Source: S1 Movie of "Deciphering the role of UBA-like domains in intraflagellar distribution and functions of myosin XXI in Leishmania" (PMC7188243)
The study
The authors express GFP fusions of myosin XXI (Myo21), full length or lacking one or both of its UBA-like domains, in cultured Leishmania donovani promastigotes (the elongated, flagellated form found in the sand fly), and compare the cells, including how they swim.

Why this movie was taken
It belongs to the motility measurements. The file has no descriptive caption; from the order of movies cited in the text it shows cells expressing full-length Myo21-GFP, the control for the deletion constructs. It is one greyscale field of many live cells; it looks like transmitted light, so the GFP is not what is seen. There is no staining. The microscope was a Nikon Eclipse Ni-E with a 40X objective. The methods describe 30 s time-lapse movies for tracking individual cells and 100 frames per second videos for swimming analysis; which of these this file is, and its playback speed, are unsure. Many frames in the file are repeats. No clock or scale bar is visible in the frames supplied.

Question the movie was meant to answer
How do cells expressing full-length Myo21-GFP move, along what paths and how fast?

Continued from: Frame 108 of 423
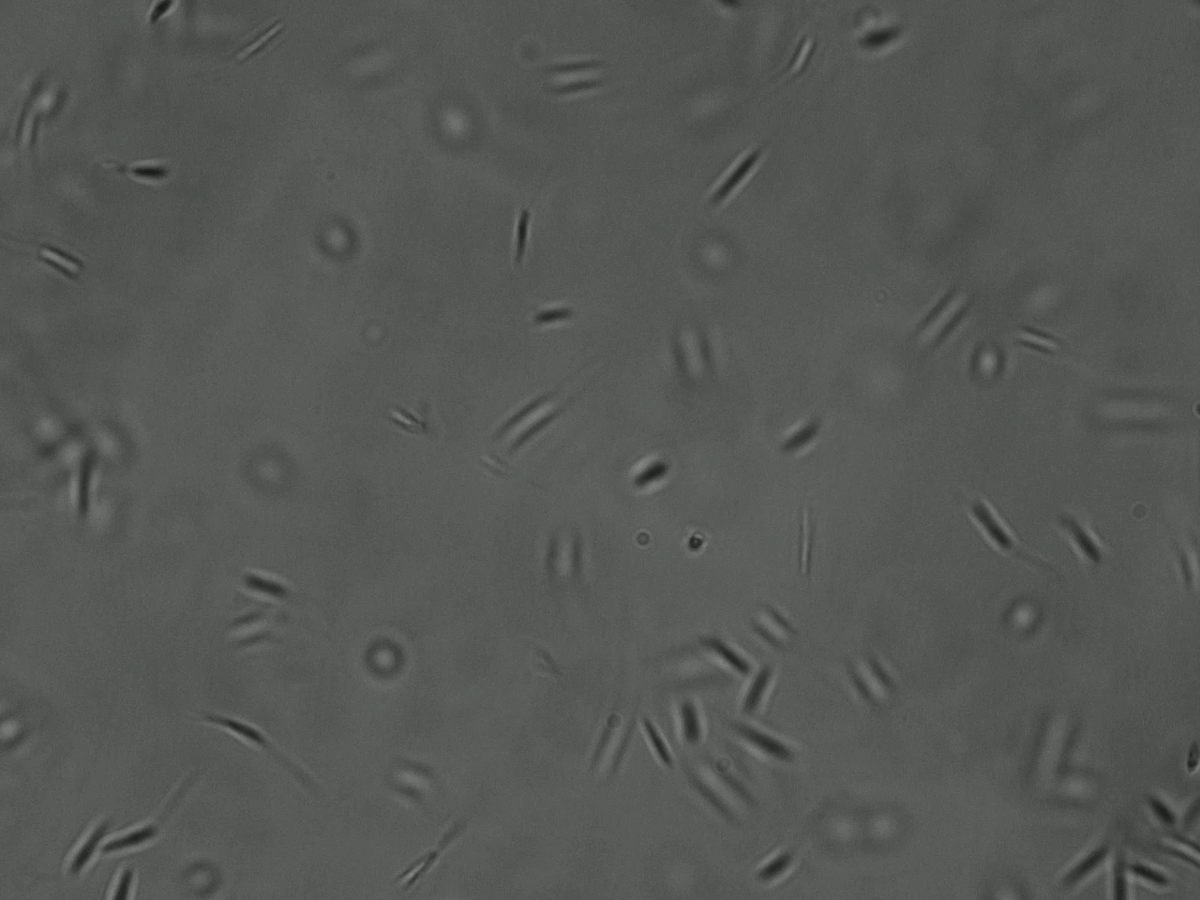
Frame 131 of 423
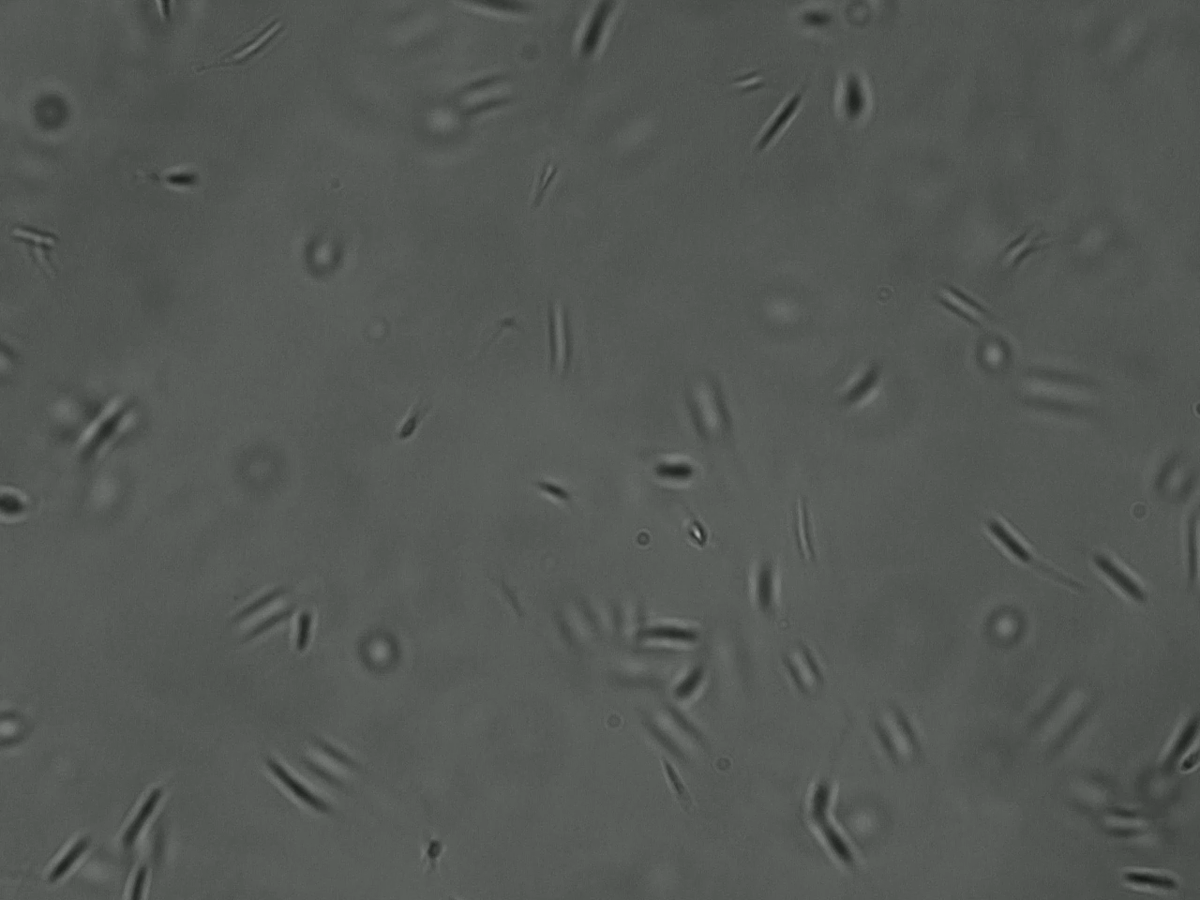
The promastigotes are mostly steering while they swim, along paths that curve in three dimensions. Just above centre, one cell travels more than a body length, swinging from oblique to vertical. It looks shorter midway and long again afterward, as expected if it tilts through the focal plane on an arc or helix; its visible flagellum pointed ahead at the start, fitting pulling by tip-to-base waves.

At lower centre two swimmers meet as a V, cross as an X and pass, now resembling one bent body. One keeps its heading, while the other, flagellum first, turns nearly vertical, perhaps from contact or its own curved path.

Tilting also changes apparent cell type: a rod near the lower edge becomes a dark spot, while a small round body left of the slender cell lengthens and shows a fine extension. My reading of rounded, non-swimming cells is therefore weaker there. The slender cell only rocks in place. At right, the faster paired swimmer still outpaces its neighbour.

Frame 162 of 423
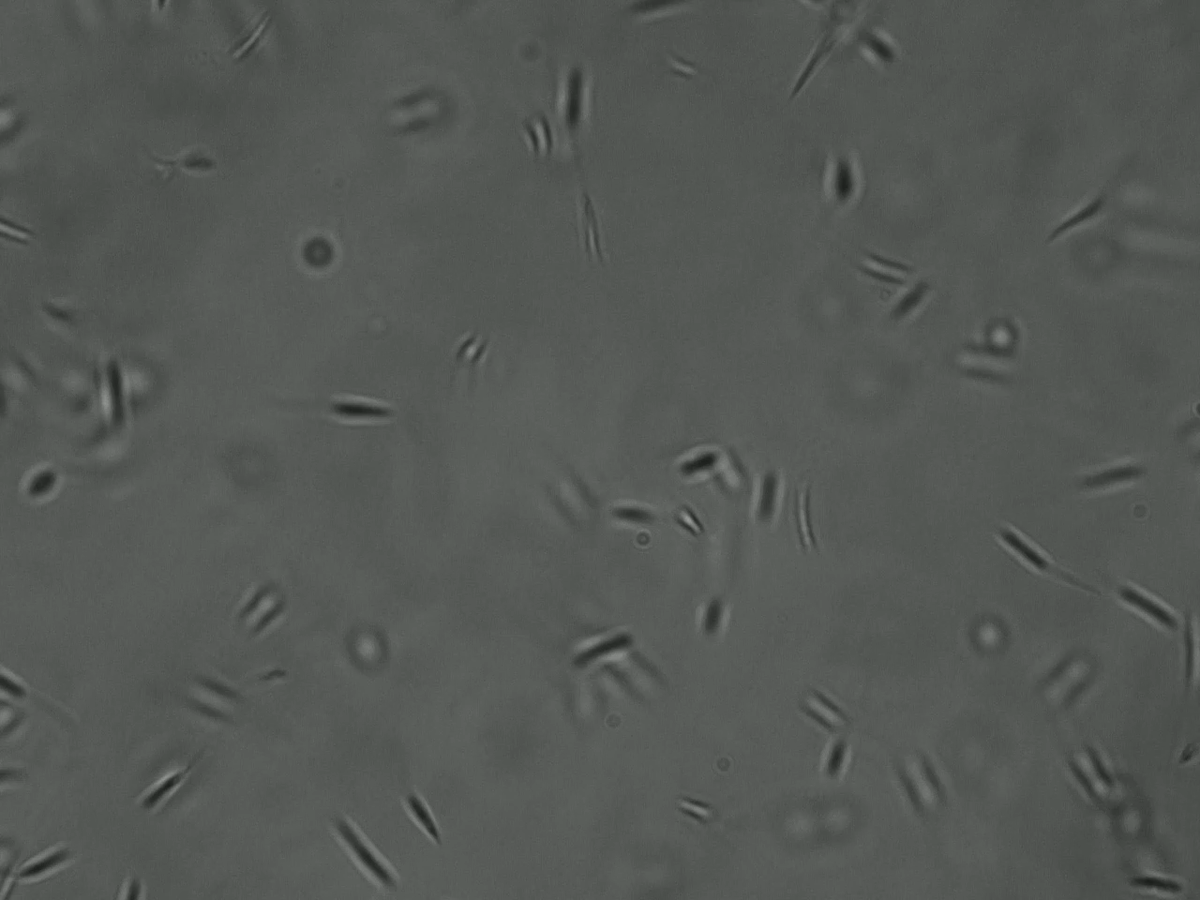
The promastigotes keep combining forward thrust with reorientation, and the clearest paths are probably helical. The swimmer just above centre advances more than a body length, leaning first to one side and then the other. A fine flagellum now points ahead, fitting tip-to-base pulling with a periodic sideways swing. Left of centre, a short, steep cell swings to nearly horizontal and roughly doubles in apparent length, as expected when a tilted cell levels into the focal plane rather than grows. The dark spot near the lower edge likewise becomes a rod again.

At lower centre, the bent-looking pair separates and swims apart, confirming an encounter.

Not all motile activity gives travel. At upper left, a short dark body moves less than its own length, and the pale, forked structure joined to one end becomes clearer. It may be a second cell attached end to end and tilted out of focus, since defocused rods elsewhere also show two dark edges, or two flagella before division. The slender cell still only rocks, so it may be attached, and the faster cell of the right-hand pair still gains ground.

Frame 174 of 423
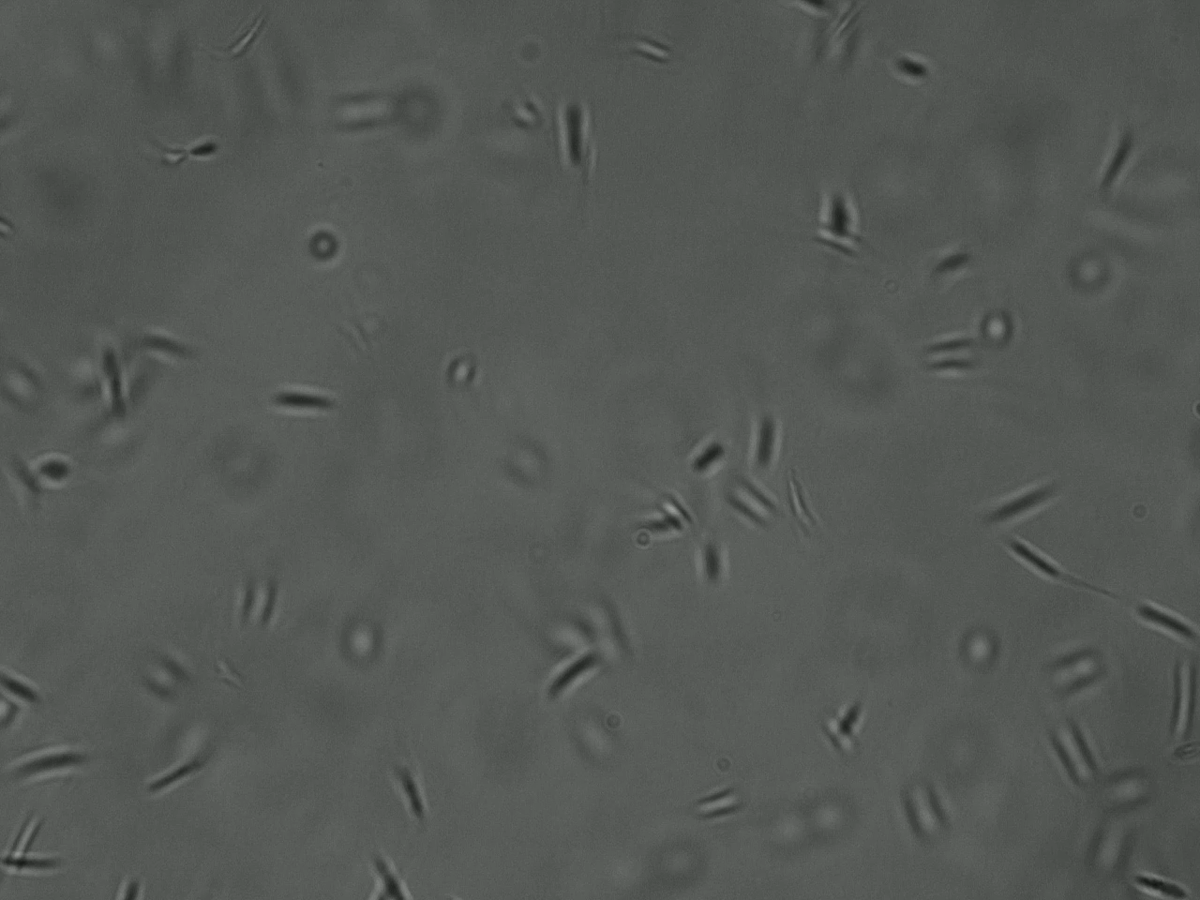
The promastigotes continue to pull themselves forward by the flagellum, and two cells now show this clearly. The horizontal swimmer left of centre advances nearly a body length toward the fine flagellum that already pointed ahead. At upper right, a slender cell travels toward its anterior extension while swinging steeper, so tip-to-base waves probably drive it along a curved or helical path.

Encounters still end in separation. The two cells that lay at right angles above and right of centre leave in opposite directions, each roughly along its own axis. One now overlaps another cell that moved down, and a blurred neighbour sharpens as it slides clear of a round profile.

Speeds remain uneven: at right, a cell with a long flagellum ahead gains only a fraction of a body length. At upper left, the pale structure persists across a narrow joint from the dark body and now encloses a bright middle between two edges, as a defocused rod would. That favours a second attached cell over two flagella, though neither is excluded.

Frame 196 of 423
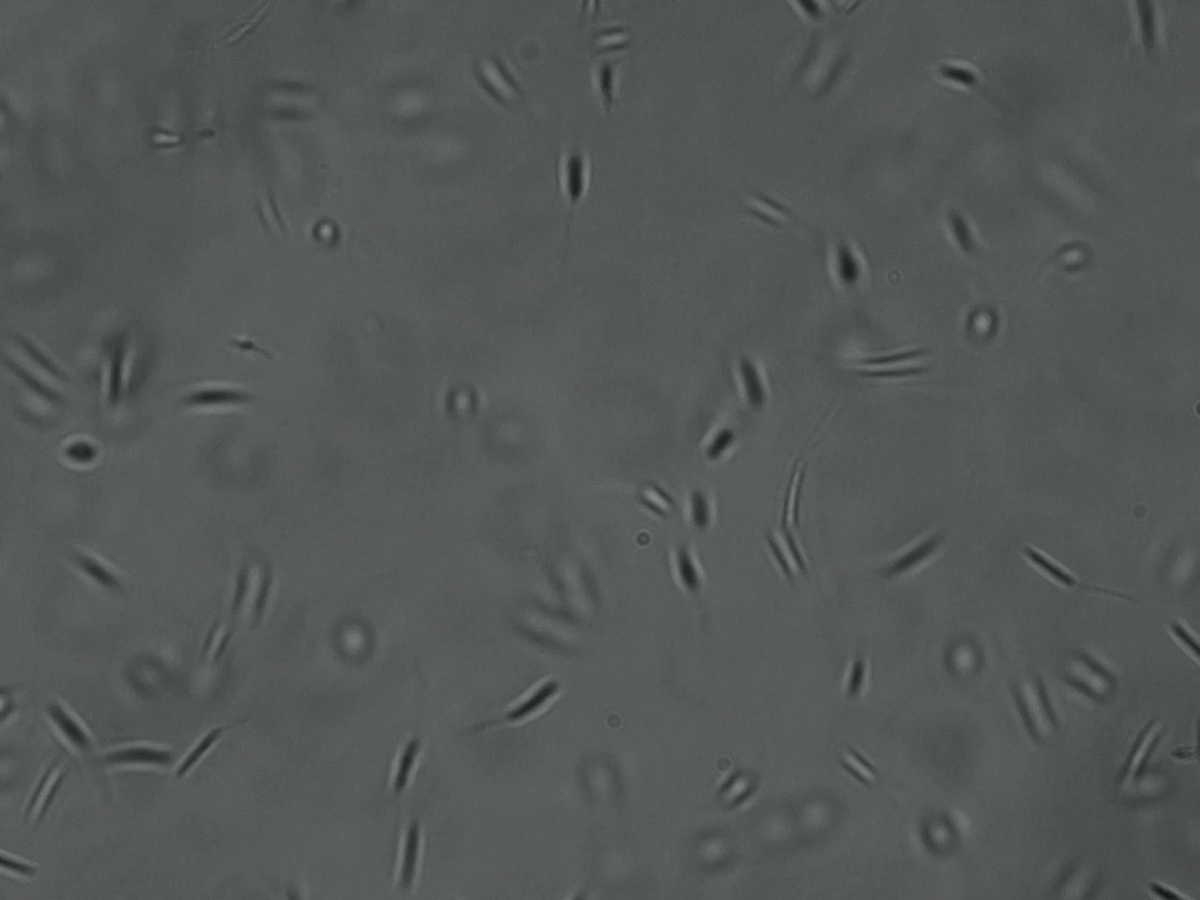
The promastigotes keep pulling themselves along independent paths, and close pairs often leave in opposite directions. At lower right, two crossed cells separate, one rising toward its long flagellum while the other descends. Just below centre, a crossed pair also comes apart, and one member heads down flagellum-first past a cell going up. These departures fit separate tip-to-base beats and argue against adhesion.

Speeds still differ widely: the upper-right swimmer covers about two body lengths while steepening through vertical, but the right-hand pair gains less than half a length despite a visible flagellum ahead. The slender cell right of centre again pivots with little travel, its long flagellum now extended; another swimmer has reached its lower end, making a false bent body.

A round profile at upper right now bears a curved flagellum, so it is probably a tilted promastigote, though a rounded flagellated cell is possible. At upper left, the former fork now looks plainly like a second short body, as its edges close into a rod while the dark body thins. Two cells held end to end, either still-joined daughters or attached neighbours, therefore fit best.

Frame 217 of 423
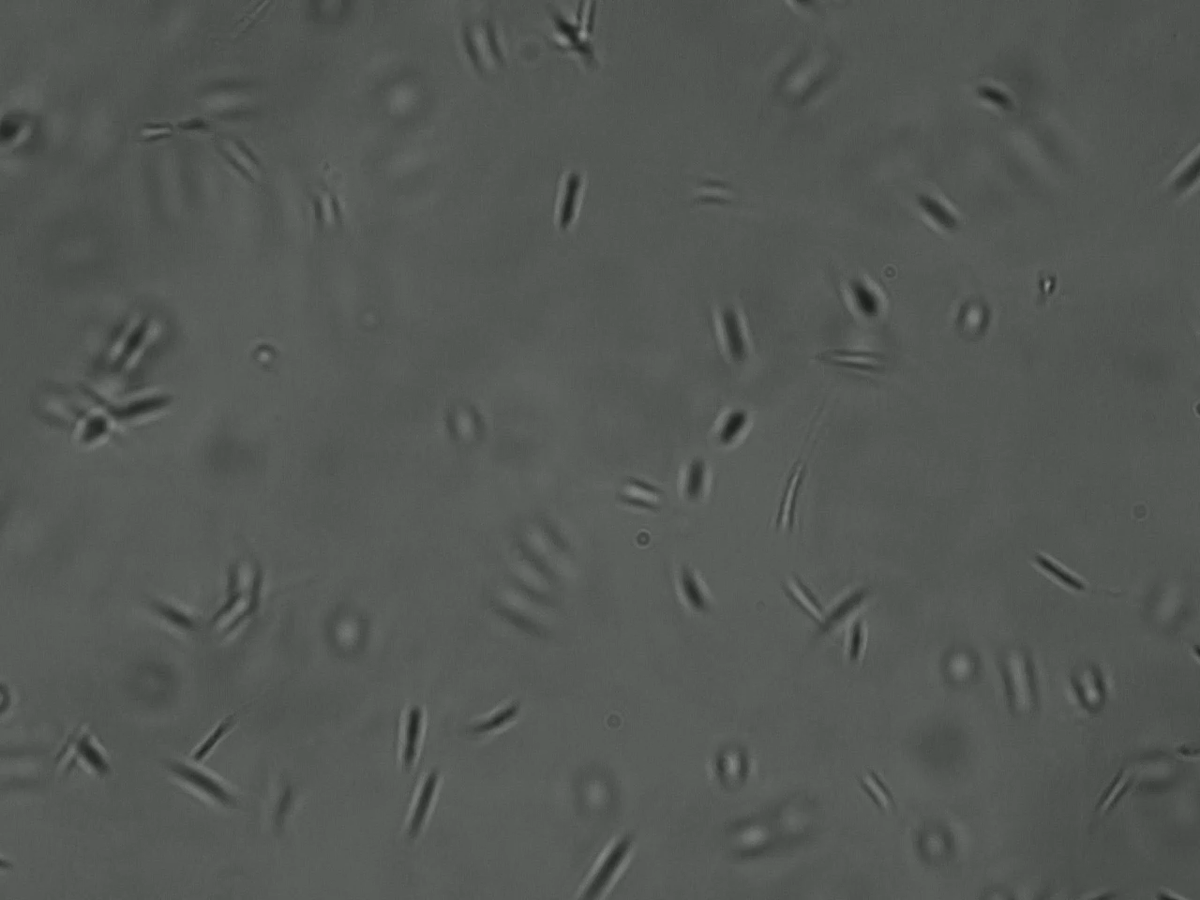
The promastigotes keep pulling themselves along separate paths, and meetings still steer no lasting pairing. At lower left, the long horizontal cell ran into the end of its oblique neighbour, briefly making a V, then passed beneath it while tilting, which confirms an encounter rather than division. The swimmer at the slender cell's lower end also left downward, confirming that the bent body was two cells; the slender cell again held its place. Its departing neighbour now converges with two others, one rising and one coming in obliquely.

Flagellum-first progress continues: the cell above centre descends and the one at lower centre heads down-left, each toward a flagellum seen ahead. The right-hand cell with a long flagellum barely gains, so having a visible flagellum does not by itself mean strong thrust.

The round, flagellated profile at upper right has apparently moved and shrunk to a small spot, favouring a tilted swimmer. At upper left, the two short bodies stay together and now look aligned end to end, which fits joined daughters or attached neighbours.

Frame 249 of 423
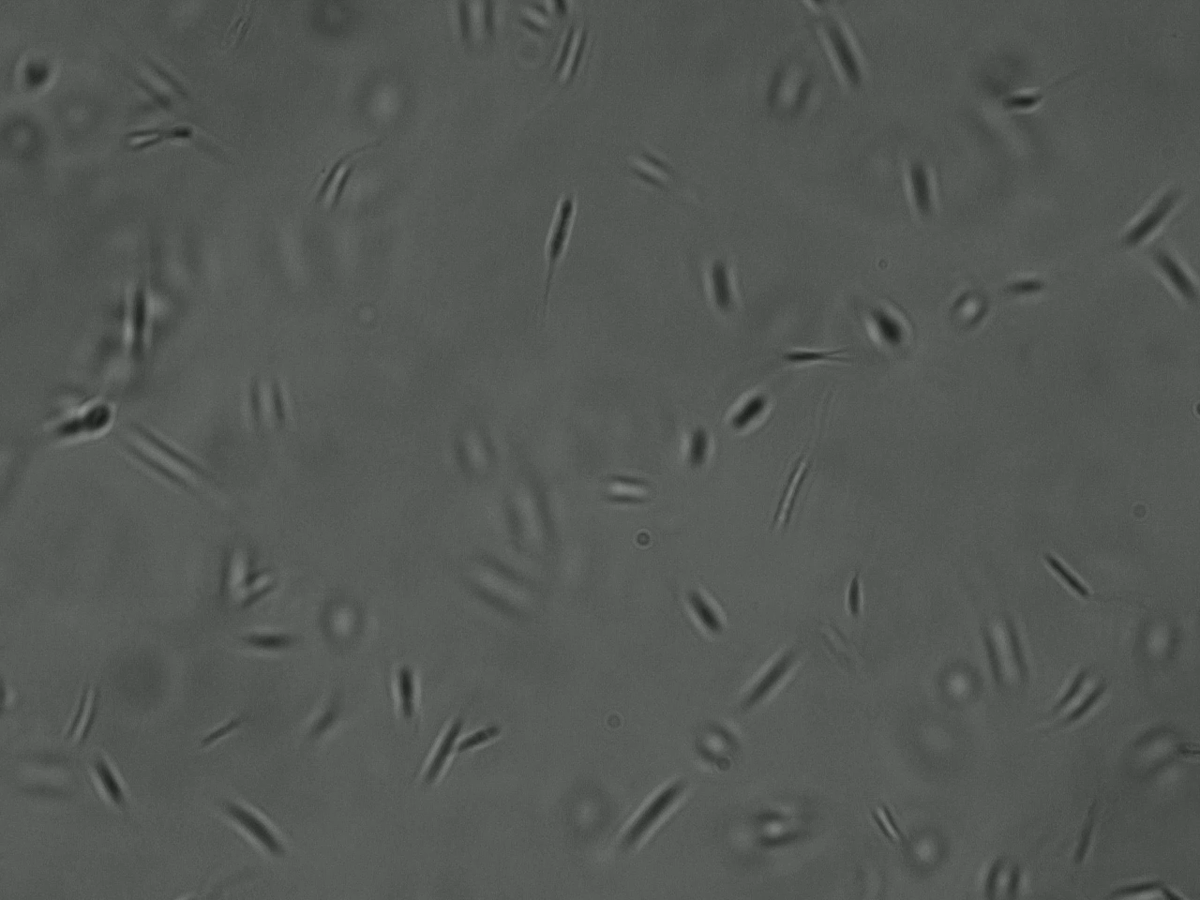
The promastigotes keep driving themselves along independent paths, and two of them cross the left-hand group in opposite directions. One slides out beneath the dark bodies with a fine flagellum ahead, as tip-to-base waves would pull it. A dark, elongated cell that lay on that same side crosses the dark round cell and reaches the far side. The moving bodies there are therefore passing swimmers rather than cluster members, while the blurred round profiles beside them shift only slightly together.

At lower centre, the three converging cells part in separate directions, the oblique one covering more than a body length, so this was another encounter. Above centre, a descending cell gains only about half a length despite a long flagellum ahead, and the right-hand flagellated cell and slender cell barely travel. Beat form, attachment or tilt could explain these differences.

The small spot at upper right becomes a horizontal rod, strengthening the tilted-swimmer reading. The joined-looking upper-left bodies stay together as a neighbour apparently crosses them, making chance overlap less likely.

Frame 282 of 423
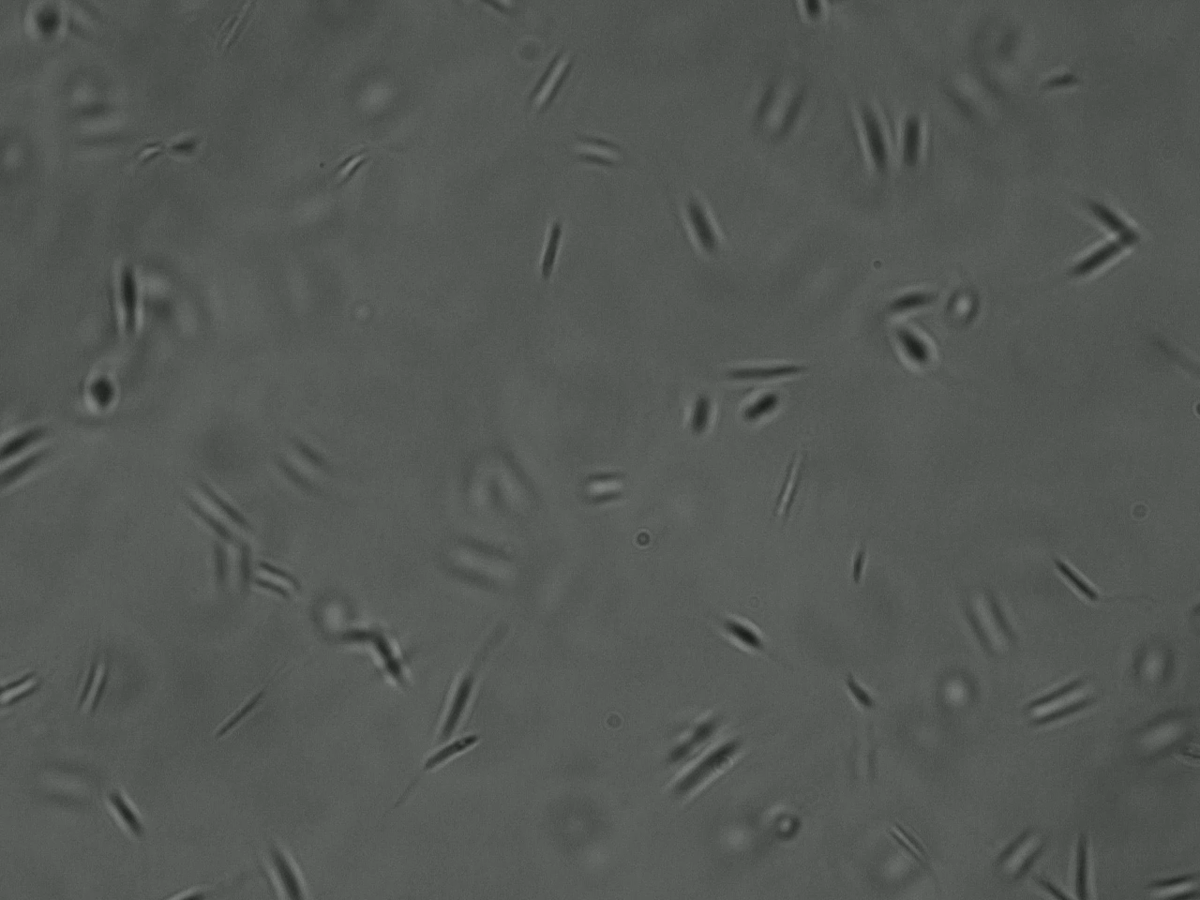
The promastigotes keep pulling themselves along separate paths, and the traffic through the left-hand group clears. The dark, elongated cell that had been crossing it slides off toward the field edge and leaves the dark round profile behind, so their joined outline was an overlap. The swimmer that emerged earlier on the other side gains about a body length toward the fine flagellum seen ahead of it, fitting tip-to-base waves. The blurred round profiles and an upright rod beside them move only slightly.

At lower centre, two swimmers approach almost head-on and now lie side by side; their opposite travel shows that this is passing, not division. Left of them, a close pair parts in opposite directions, each flagellum-first. At right, two cells progress from a T through an X to a V, again crossing.

Speeds remain uneven. A swimmer passes over a round profile that barely moves, while the slender cell right of centre holds its place. The upper-left bodies still meet end to end, consistent with late division or attachment.

